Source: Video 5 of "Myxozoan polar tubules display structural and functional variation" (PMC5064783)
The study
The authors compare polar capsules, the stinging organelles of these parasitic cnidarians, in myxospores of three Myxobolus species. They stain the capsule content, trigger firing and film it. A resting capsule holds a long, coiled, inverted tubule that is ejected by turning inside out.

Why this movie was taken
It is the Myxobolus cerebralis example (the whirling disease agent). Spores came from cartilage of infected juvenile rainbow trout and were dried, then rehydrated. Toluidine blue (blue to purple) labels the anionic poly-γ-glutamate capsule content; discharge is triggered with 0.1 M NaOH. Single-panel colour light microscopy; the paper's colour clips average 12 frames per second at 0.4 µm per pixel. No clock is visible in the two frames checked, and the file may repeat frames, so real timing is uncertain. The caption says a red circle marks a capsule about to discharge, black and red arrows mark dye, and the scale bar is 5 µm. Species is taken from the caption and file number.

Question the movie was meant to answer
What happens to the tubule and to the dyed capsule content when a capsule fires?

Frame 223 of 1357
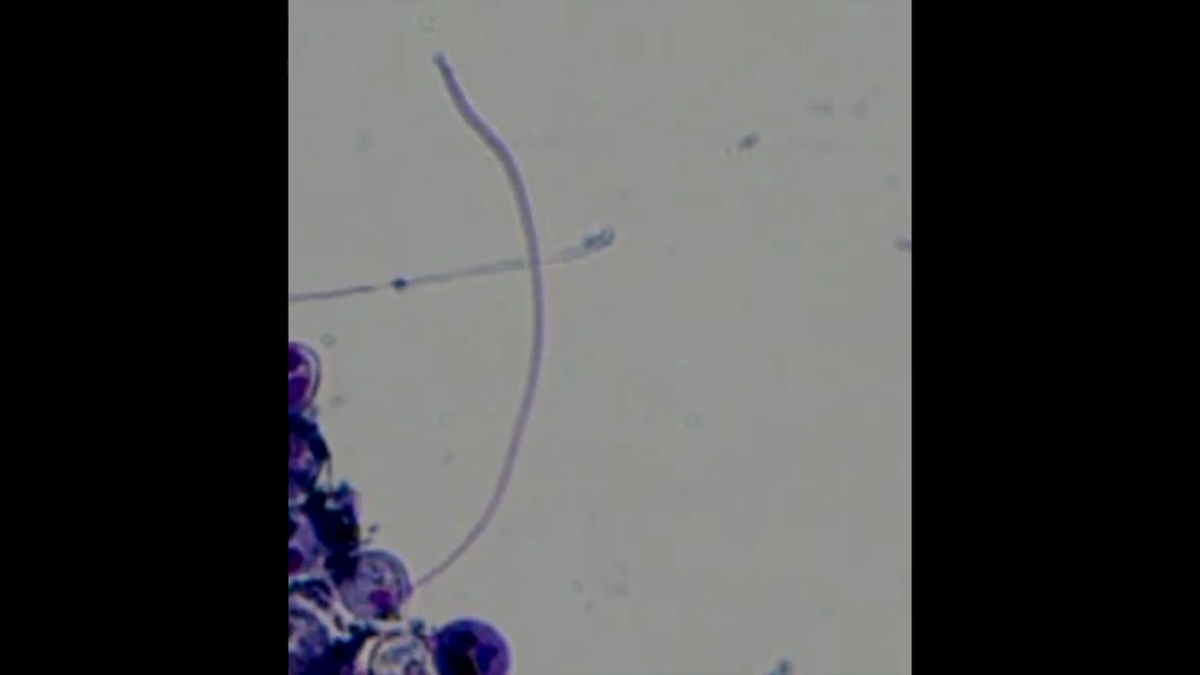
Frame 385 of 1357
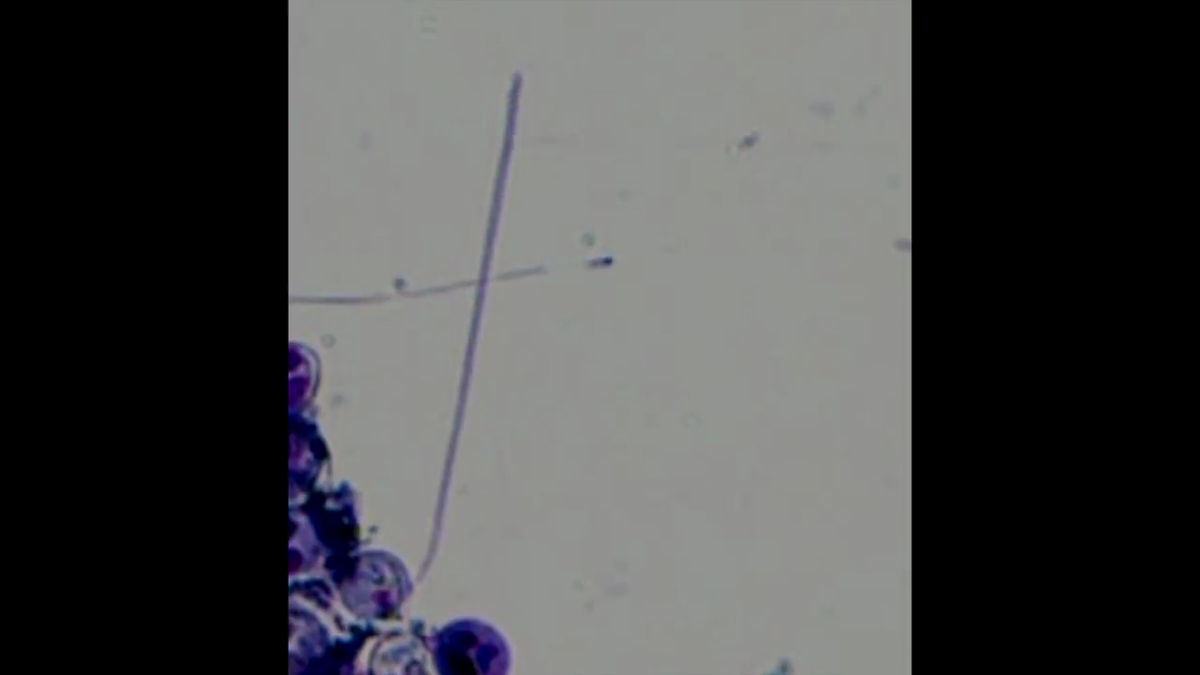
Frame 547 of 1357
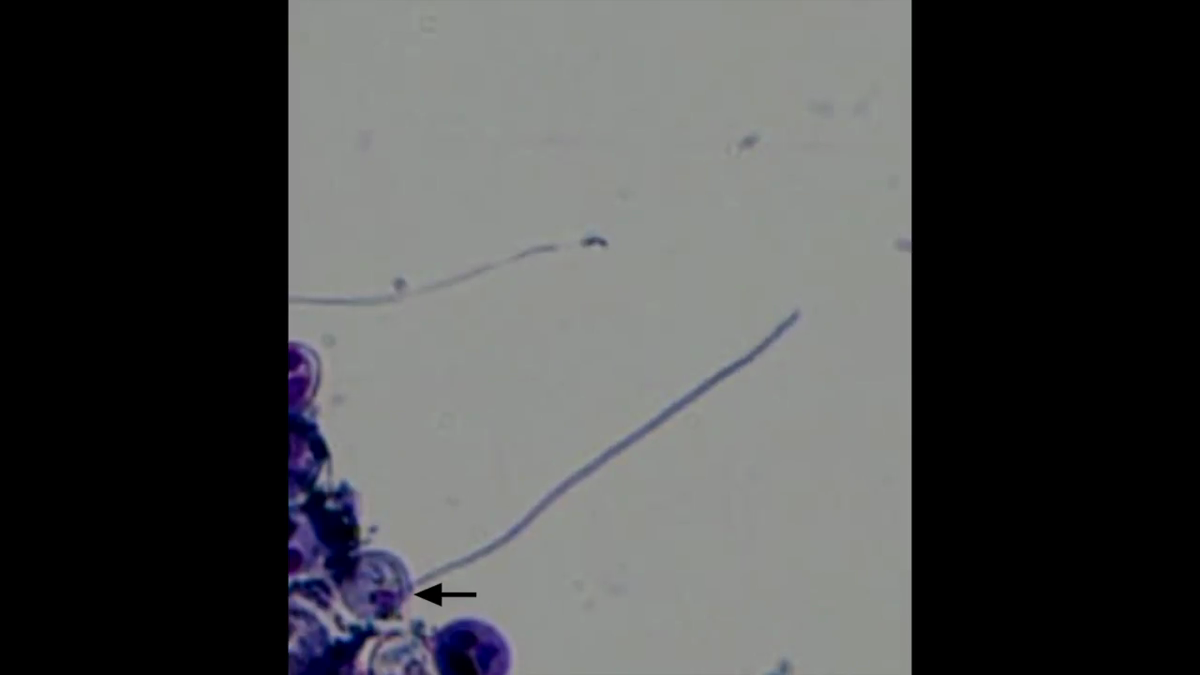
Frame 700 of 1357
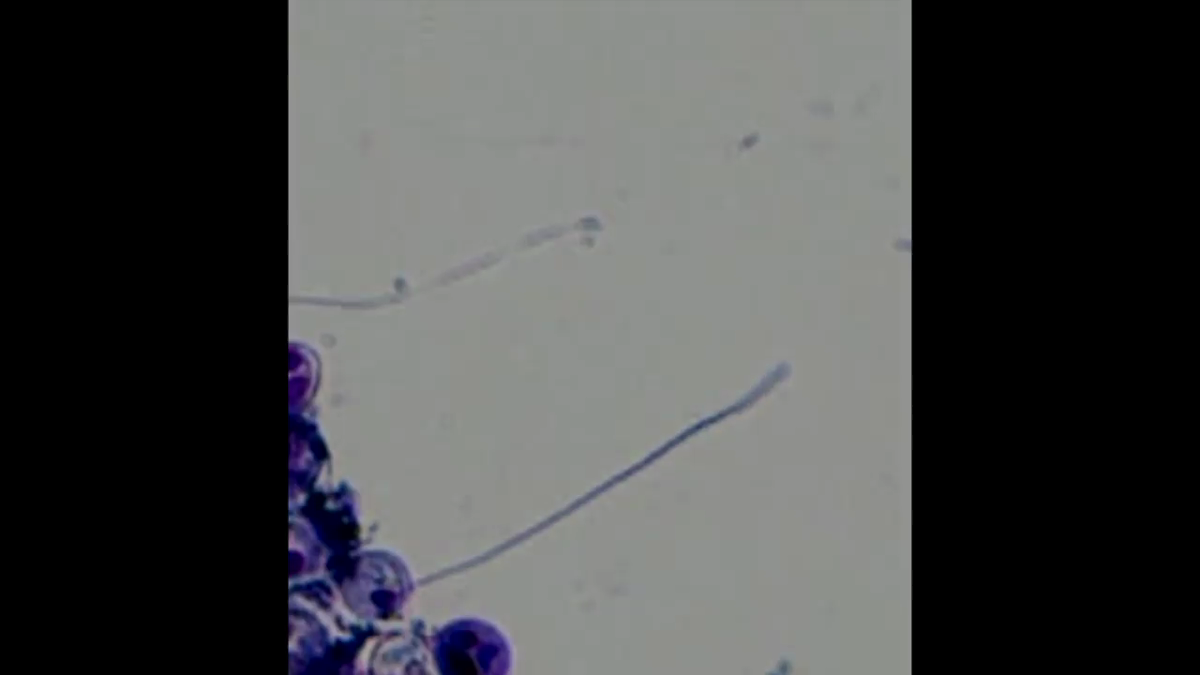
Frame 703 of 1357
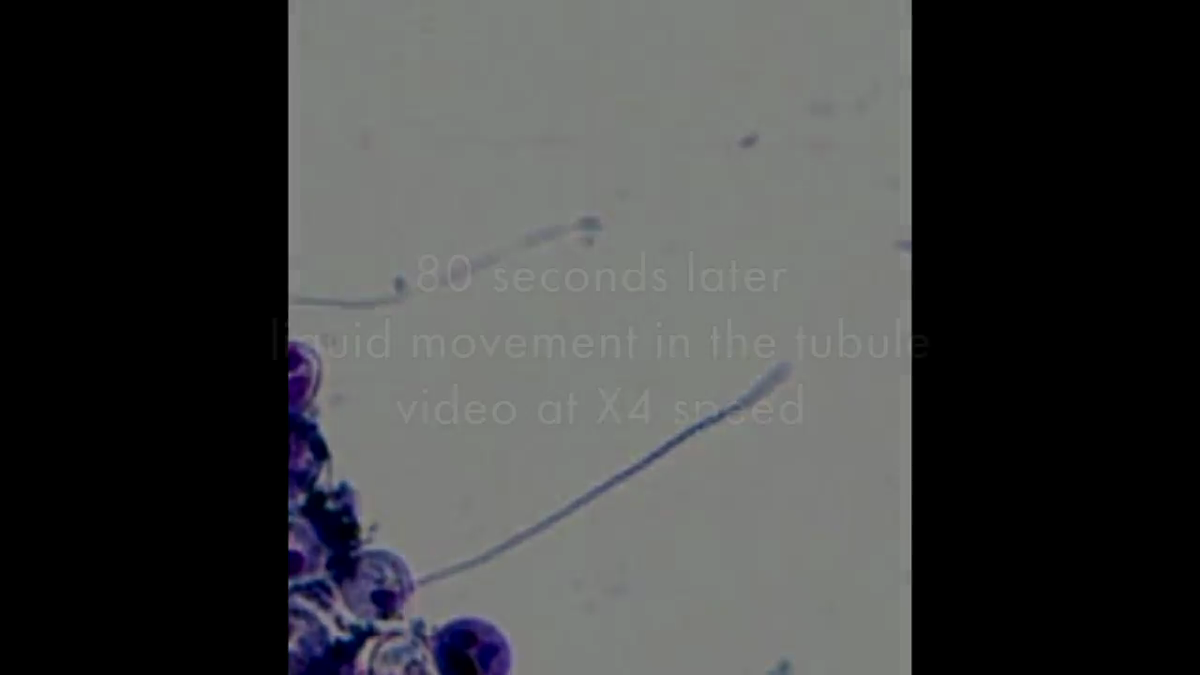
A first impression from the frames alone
The everted tubule keeps shortening to about half its length while still attached. The frames show a long bowed tubule just after firing that first straightens, then loses path length through large changes of direction, and ends at roughly half its first visible length. Straightening alone does not shorten a path, and tilt would have to grow steadily in one sense through a wide swing. Inference: the wall is stretched by pressure during eversion and recoils slowly as pressure falls. In life this could reel the spore and host epithelium together. Content loss or an alkali effect on the wall could also shorten it.

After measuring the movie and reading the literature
Fired parasite thread shrinks to half length
After one whirling-disease spore fired its stinging thread, the thread stayed attached and slowly shrank to about half its starting length, something the authors had already reported and plotted.

Myxobolus spores carry stinging capsules whose coiled thread is thrown out by turning inside out. The first reader noticed that, in the whirling disease species, the thread keeps shortening after firing. In the one discharge that can be followed from start to end, this is correct. Traced from spore to tip in 43 frames, the thread goes from 665 px to 343 px, or 52%. Early on, straightening and true loss of path are mixed. Once straight, with path and chord within 2%, it still goes from 537 to 343 px. A debris particle stays within about a pixel in each segment, and the zoom step at the text card is about 1.5%. The stained tip stays joined to the spore by a thin line, so fading is not the explanation. Frames repeat, the second segment is sped up, and the largest step lies inside the cut, so no true rates can be given. Other threads of this species in the field could not be used.

One discharge in each of two other species was also traced: M. shantungensis falls to 51% and M. klamathellus to 41%. An anchored M. klamathellus thread drags its spore, which tilt cannot do. Videos 1 to 3 appear to share events, so they are not independent repeats. Tilt in the M. cerebralis movie was not measured; it would have to reach about 58 degrees, which I think unlikely.

The cause, recoil of a wall stretched by pressure, is untested. Up to f691 the thread narrows as it shortens, and dye returns to the capsule from about f406. But 22% of the length goes while the capsule is still losing dye, and the far part looks wider after the cut, where focus changes. All discharges were triggered with sodium hydroxide, so an alkali effect on the wall remains open. Reeling in host tissue is not shown for this species.

The finding is not new. The abstract reports extension followed by contraction in all three species and calls it elasticity; the text attributes the return of dye in this movie to 'elastic contraction'. Figure 1d plots M. cerebralis length falling to roughly 56% over 90 seconds, averaged over three capsules. Figure 2 shows only the surface of M. klamathellus threads. A later paper repeats the anchoring-and-contraction role, and an elastic protein is known from Hydra capsules and tubules.

Verdict: a sound observation, fully contained in the source paper, with its mechanism untested.

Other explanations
1. Tilt out of plane as main cause (about 5%): needs about 58 degrees at the end. Against: shaft and tip in similar focus for long stretches. For: motion blur and swing at f388-433, defocus after f826; it may contribute.
2. Only the stained part shortens as dye drains (about 3%): the stained tip itself moves toward the base. No wall marks to test directly.
3. Tip re-inverting (about 2%): none seen, resolution limited.
4. Alkali or osmotic action on the wall (about 25-30% as driver of, or contributor to, a real contraction): not excluded, since all discharges were triggered with NaOH.
5. Zoom, drift or splice (under 1%): controls; path already falls to 68% before the splice.

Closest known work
PMC5064783 (source, opened and read, Figs 1 and 2 viewed): same phenomenon, species and movie, with similar final length. Nothing is left as new; my tracing is a check on one capsule.
PMC5566210 (Ceratonova shasta, opened, passages read): says fired tubules anchor the spore, 'in some cases by contracting to achieve closer contact'. Same role; the passages read do not measure it.
PMC4321713 (Cnidoin, Hydra, opened, passages read): elastic protein in nematocyst walls and tubules. Makes recoil plausible; different animal, and no tubule contraction in the passages read.

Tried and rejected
Straightening, drift, zoom and dye fading rejected as full explanations. The first debris check missed its particle and was discarded; a check replaces it. Capsule darkness after the cut jumps with focus (822 to 1526 px, f850-1024), so only f109-691 is used. Width after the cut is unreliable (slugs, focus) and went against steady thinning. Attempt to add a second M. cerebralis tubule failed: the automatic tip landed on a neighbouring tubule or on background in several frames. Video 3 final trace (147 px) covers only part of the tubule and is not used. Video 2 trace rises 909 to 946 px before falling, so its ratio depends on the start frame (41-42%). Literature searches gave no other direct measurement.

